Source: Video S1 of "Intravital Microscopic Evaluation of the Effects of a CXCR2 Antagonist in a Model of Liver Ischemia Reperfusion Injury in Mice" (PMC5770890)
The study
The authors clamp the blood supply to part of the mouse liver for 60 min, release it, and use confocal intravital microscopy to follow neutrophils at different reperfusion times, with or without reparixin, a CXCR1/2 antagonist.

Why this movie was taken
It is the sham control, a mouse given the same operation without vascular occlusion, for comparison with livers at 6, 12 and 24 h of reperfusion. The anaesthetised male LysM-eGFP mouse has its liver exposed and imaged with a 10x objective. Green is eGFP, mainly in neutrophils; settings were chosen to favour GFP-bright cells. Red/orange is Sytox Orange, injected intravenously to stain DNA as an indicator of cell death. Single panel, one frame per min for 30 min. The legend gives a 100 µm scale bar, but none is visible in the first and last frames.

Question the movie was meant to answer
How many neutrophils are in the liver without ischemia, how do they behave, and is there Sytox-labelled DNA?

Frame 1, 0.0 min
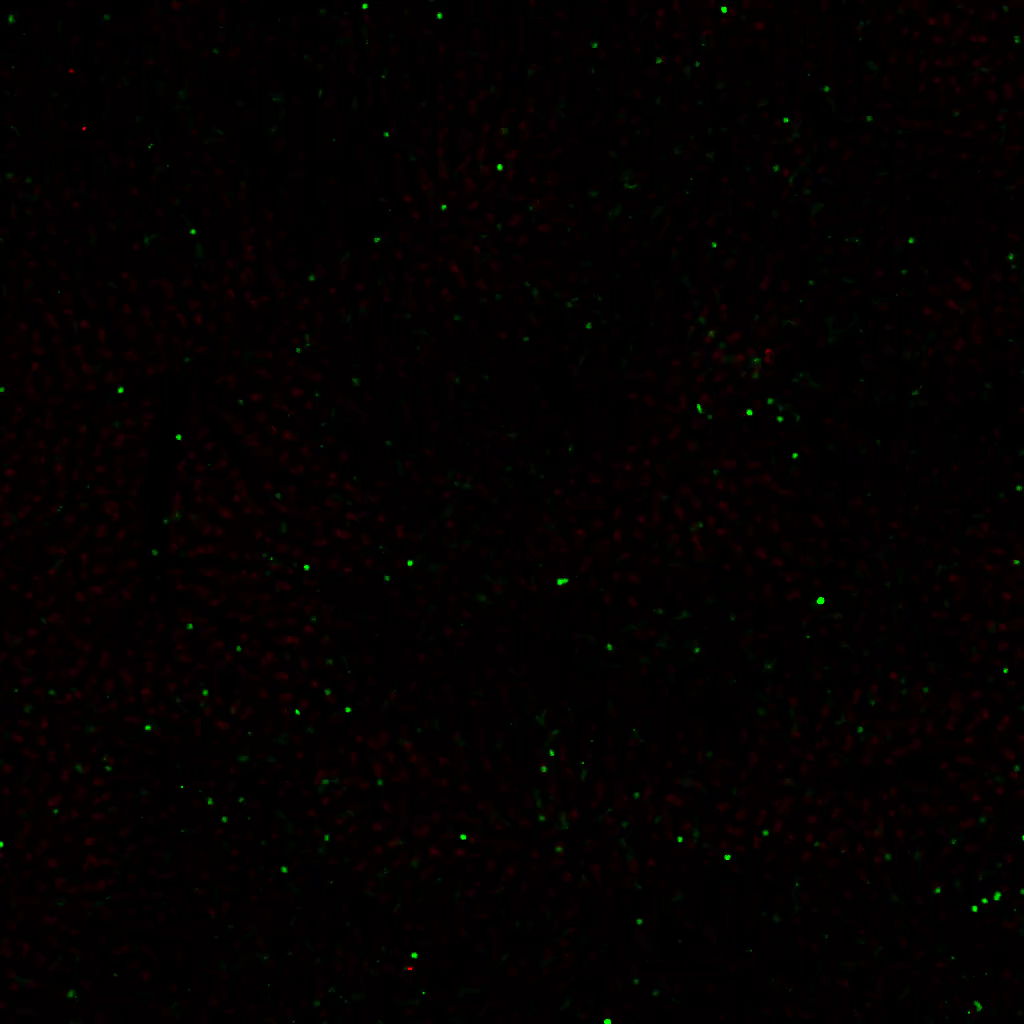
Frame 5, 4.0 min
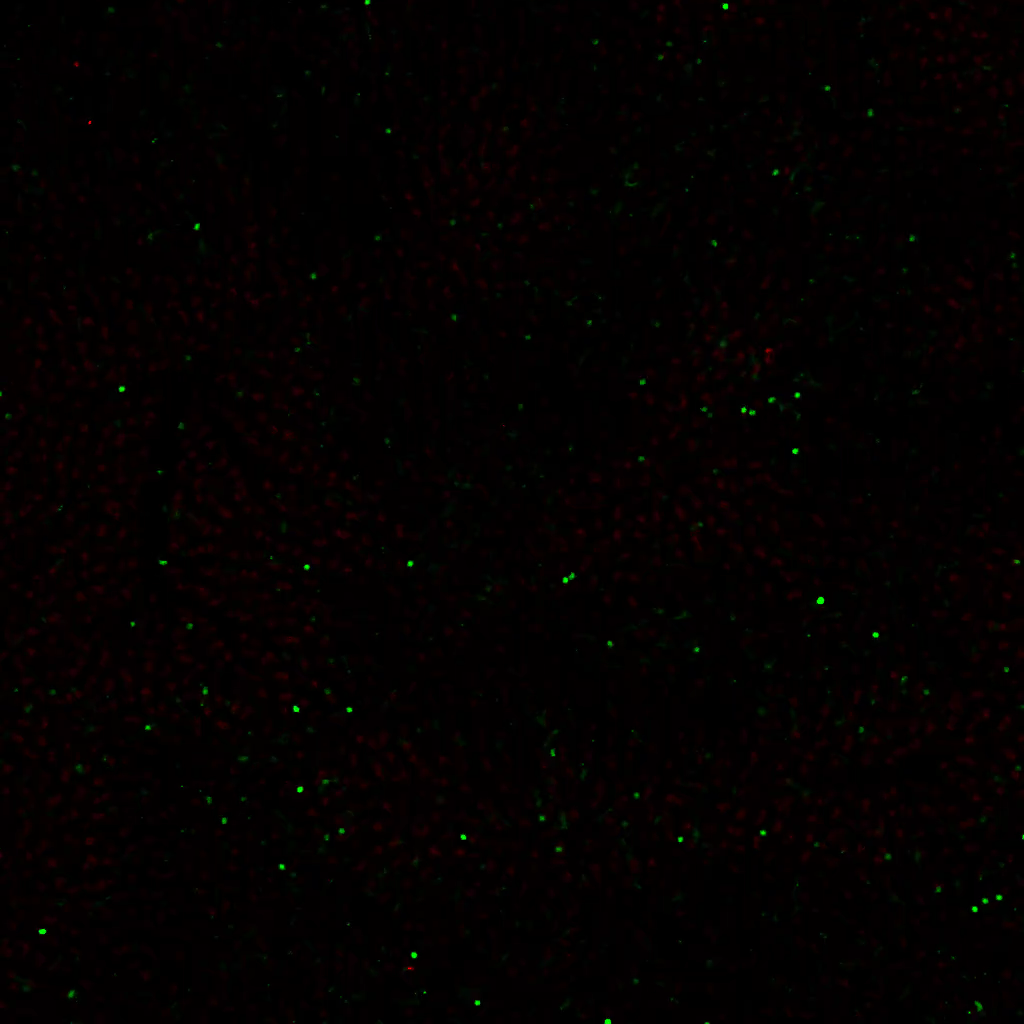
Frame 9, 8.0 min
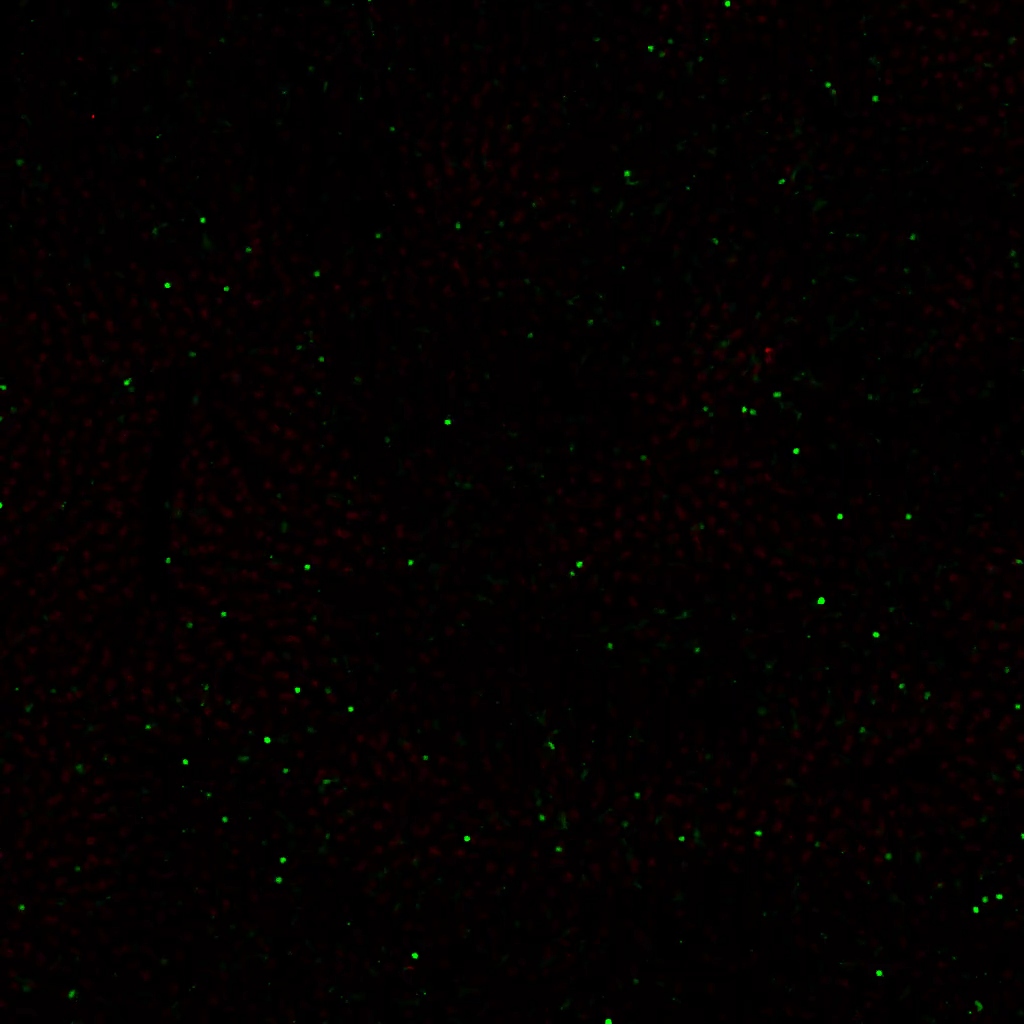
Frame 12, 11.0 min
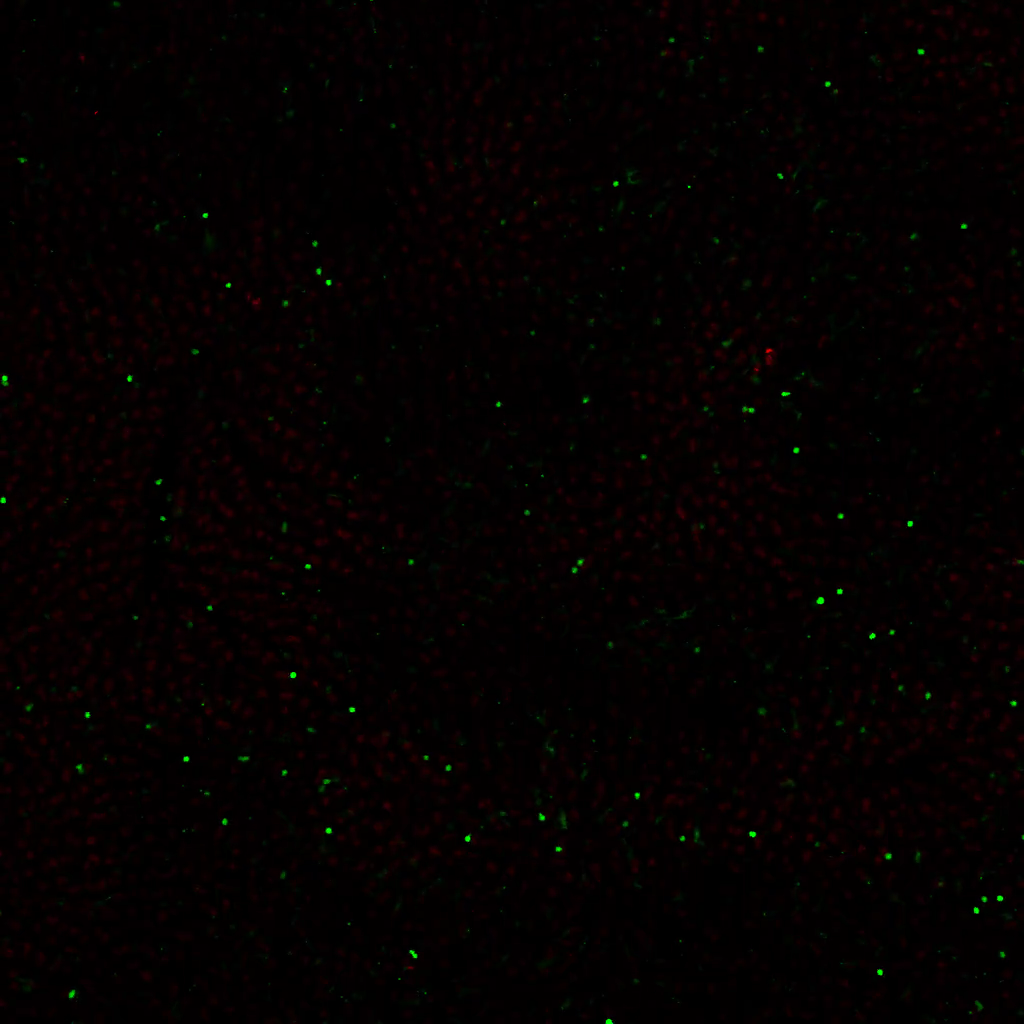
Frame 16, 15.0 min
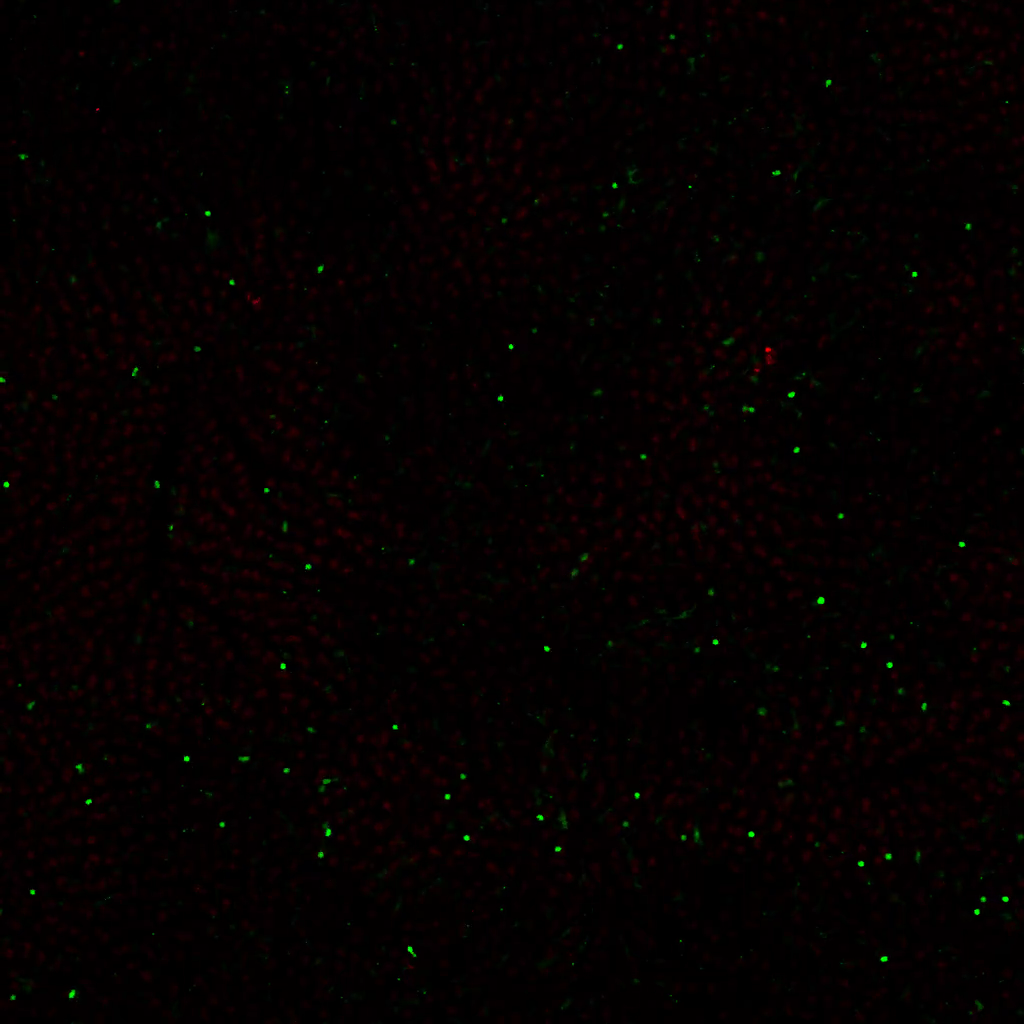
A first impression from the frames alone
One neutrophil makes a 30-min stop-and-go journey that the notes describe as several separate cells. The close-ups let one bright cell be linked in every frame. It is still from 0 to 4 min, steps at 4-5 min, nearly stops until 8 min, and moves at 8-10 min. It is still until 13 min, steps at 13-15 min and pauses again. From about 18 min it creeps continuously to the end. The path keeps roughly one direction (up, then up and toward the vein) and covers around ten cell widths, well beyond the shift of held neighbours. Alternating pauses and steps along a persistent course suggest integrin- or CD44-type adhesion cycles or repeated constrictions in one sinusoid. The late switch to smoother crawling could be a change of state, such as priming, or a change of channel. Neither cause can be seen. It is striking in a sham liver with no swarm nearby.

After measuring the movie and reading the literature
One neutrophil crawls stop-and-go through uninjured liver
In a mouse liver that was exposed but not starved of blood, 1 of the 25 white blood cells that could be followed for the whole half hour paused and stepped three times, then crept more evenly, covering about 85 pixels (roughly 0.1 mm) along a nearly constant course, while 23 of the other 24 ended within 22 pixels of where they began.

What cannot be tested comes first. There is no vessel, flow or adhesion label, one frame per minute and one sham movie, so the proposed causes (integrin or CD44 cycles, constrictions, priming) are open. I did not run the changepoint test on the other cells. The injury movies are too crowded for safe linking.

What is seen is one cell. Of 25 bright cells tracked in every frame, one travels far. Starting below and to the right of a dark vessel-like band, it sits still for four minutes, jumps about 13 pixels in the next, rests until minute 8, moves 17 pixels in two minutes, rests until 13, moves again, and rests until 18. It then creeps, with two brief slow minutes, to the end. The first reader's timetable is essentially right. The cell ends about 85 pixels away, some 11 cell lengths and roughly 0.1 mm by my scale estimate, having gone backwards by only about 3 pixels. Of the other 24, one moved 41.5 pixels and 23 no more than 22. Cells seen only briefly are outside this comparison.

It is one cell, not a relay: nothing else comes within 29.9 pixels, brightness varies by 12-14%, and the track does not depend on threshold. It is not tissue motion: local drift is about 6 pixels and held cells step 0.35 pixel per minute.

Mixing pauses and steps is common here: 12 of 61 longer tracks do so. Distance and straightness set this one apart. Its pauses are no more clustered than shuffled steps, so a cycle is not shown.

The late switch is weaker. Steps become more even (p=0.0075 with a free changepoint) and the cell lengthens from 7.3 to 9.5 pixels. But mean speed is unchanged, elongation barely exceeds that of the next cell, it hardly follows step size (rho 0.16), and the cell was chosen because it was striking.

The likeliest account is ordinary intravascular crawling; passive slipping and re-lodging could explain the early jumps. The nuclear pattern could not serve as a sinusoid map.

The paper reports sham means, with displacement about 7 um, and its Fig 4A draws a few long sham tracks without comment. Crawling in inflamed liver sinusoids is reviewed in PMC4330908, and capillary crawling is described in PMC4192594. What remains new is a single minute-by-minute example of familiar behaviour. Its use is a caution: a small sham mean can hide a rare long-distance traveller.

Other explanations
Different cells replacing each other: about 2%; next object at least 29.9 px away, steady brightness, identical track at four thresholds.
Tissue drift: under 1%; about 6 px against 85 px net, held cells 0.35 px/min.
Passive slip and re-lodging by flow in the first 18 min: about 15-20%; fits round shape, one direction and pauses; fits the late elongated creep poorly. Not separable at one frame per min.
Constrictions or branch points causing pauses: cannot tell; sinusoids unlabelled.
Late evenness and elongation as chance or change of channel rather than change of state: about 40-50%; the cell was picked as the most striking, shape change barely exceeds the others, and the same test was not run on them.
Bright GFP monocyte rather than neutrophil: about 10%; settings exclude dim cells, but no Ly6G label in this movie.

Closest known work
Nearest: PMC5770890 (opened), the same movie: it has population means and a few long sham tracks in Fig 4A. Left as new: the minute-by-minute course of one sham cell.
PMC4330908 (opened, passages): review; CD44 needed for neutrophil adhesion, spreading and start of intravascular crawling in liver in endotoxemia, Mac-1 for adhesion to fMLP. Same cell and organ; inflamed, no sham time course in the passages read.
PMC4192594 (opened, passages): elongated neutrophils crawl back and forth over a few hundred microns in skin capillaries, integrin-dependent. Differs in organ, infection and reversal.
PMC7683517 (opened, passages): review; homeostatic marginated lung neutrophils tether, crawl and arrest; liver holds marginated neutrophils.
PMC7527534 (opened, passages): review; iNKT cells patrol sinusoids slowly without directional bias. Different cell.
PMC5958313 (opened, passages): liver myelomonocytic and T-cell tracking in listeriosis, arrest coefficient (<2 um/min). Infected.
PMC6913334 (opened, part): LysM-GFP liver with vehicle controls; counts and shape, no tracks in what I read.
PMC8202015 (opened, passages): few neutrophils in superficial sinusoids of baseline WT liver; no pause analysis in what I read.
PMC1073691 (NKT patrolling) could not be opened.

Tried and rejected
Structure tensor of red nuclei as sinusoid axis: coherence 0.05-0.38 near the path; field-wide check gave 8/7/1 steps and 1/2/0 cell axes in 0-30/30-60/60-90 degree bins (n=16, n=3), too few to validate; no claim about crossing plates. Runs test for clustered pauses: not significant. Step-eccentricity correlation in the target: 0.16. Automated comparison with IR movies: unsafe through crowding. First registration call failed on a library argument; the rerun recovered a synthetic (3,-2) shift as (-2.9,1.95), sign by convention. Block drift at upper left reaches about 20 px, so other cells' displacements there are less certain. Changepoint test on other cells: not run.

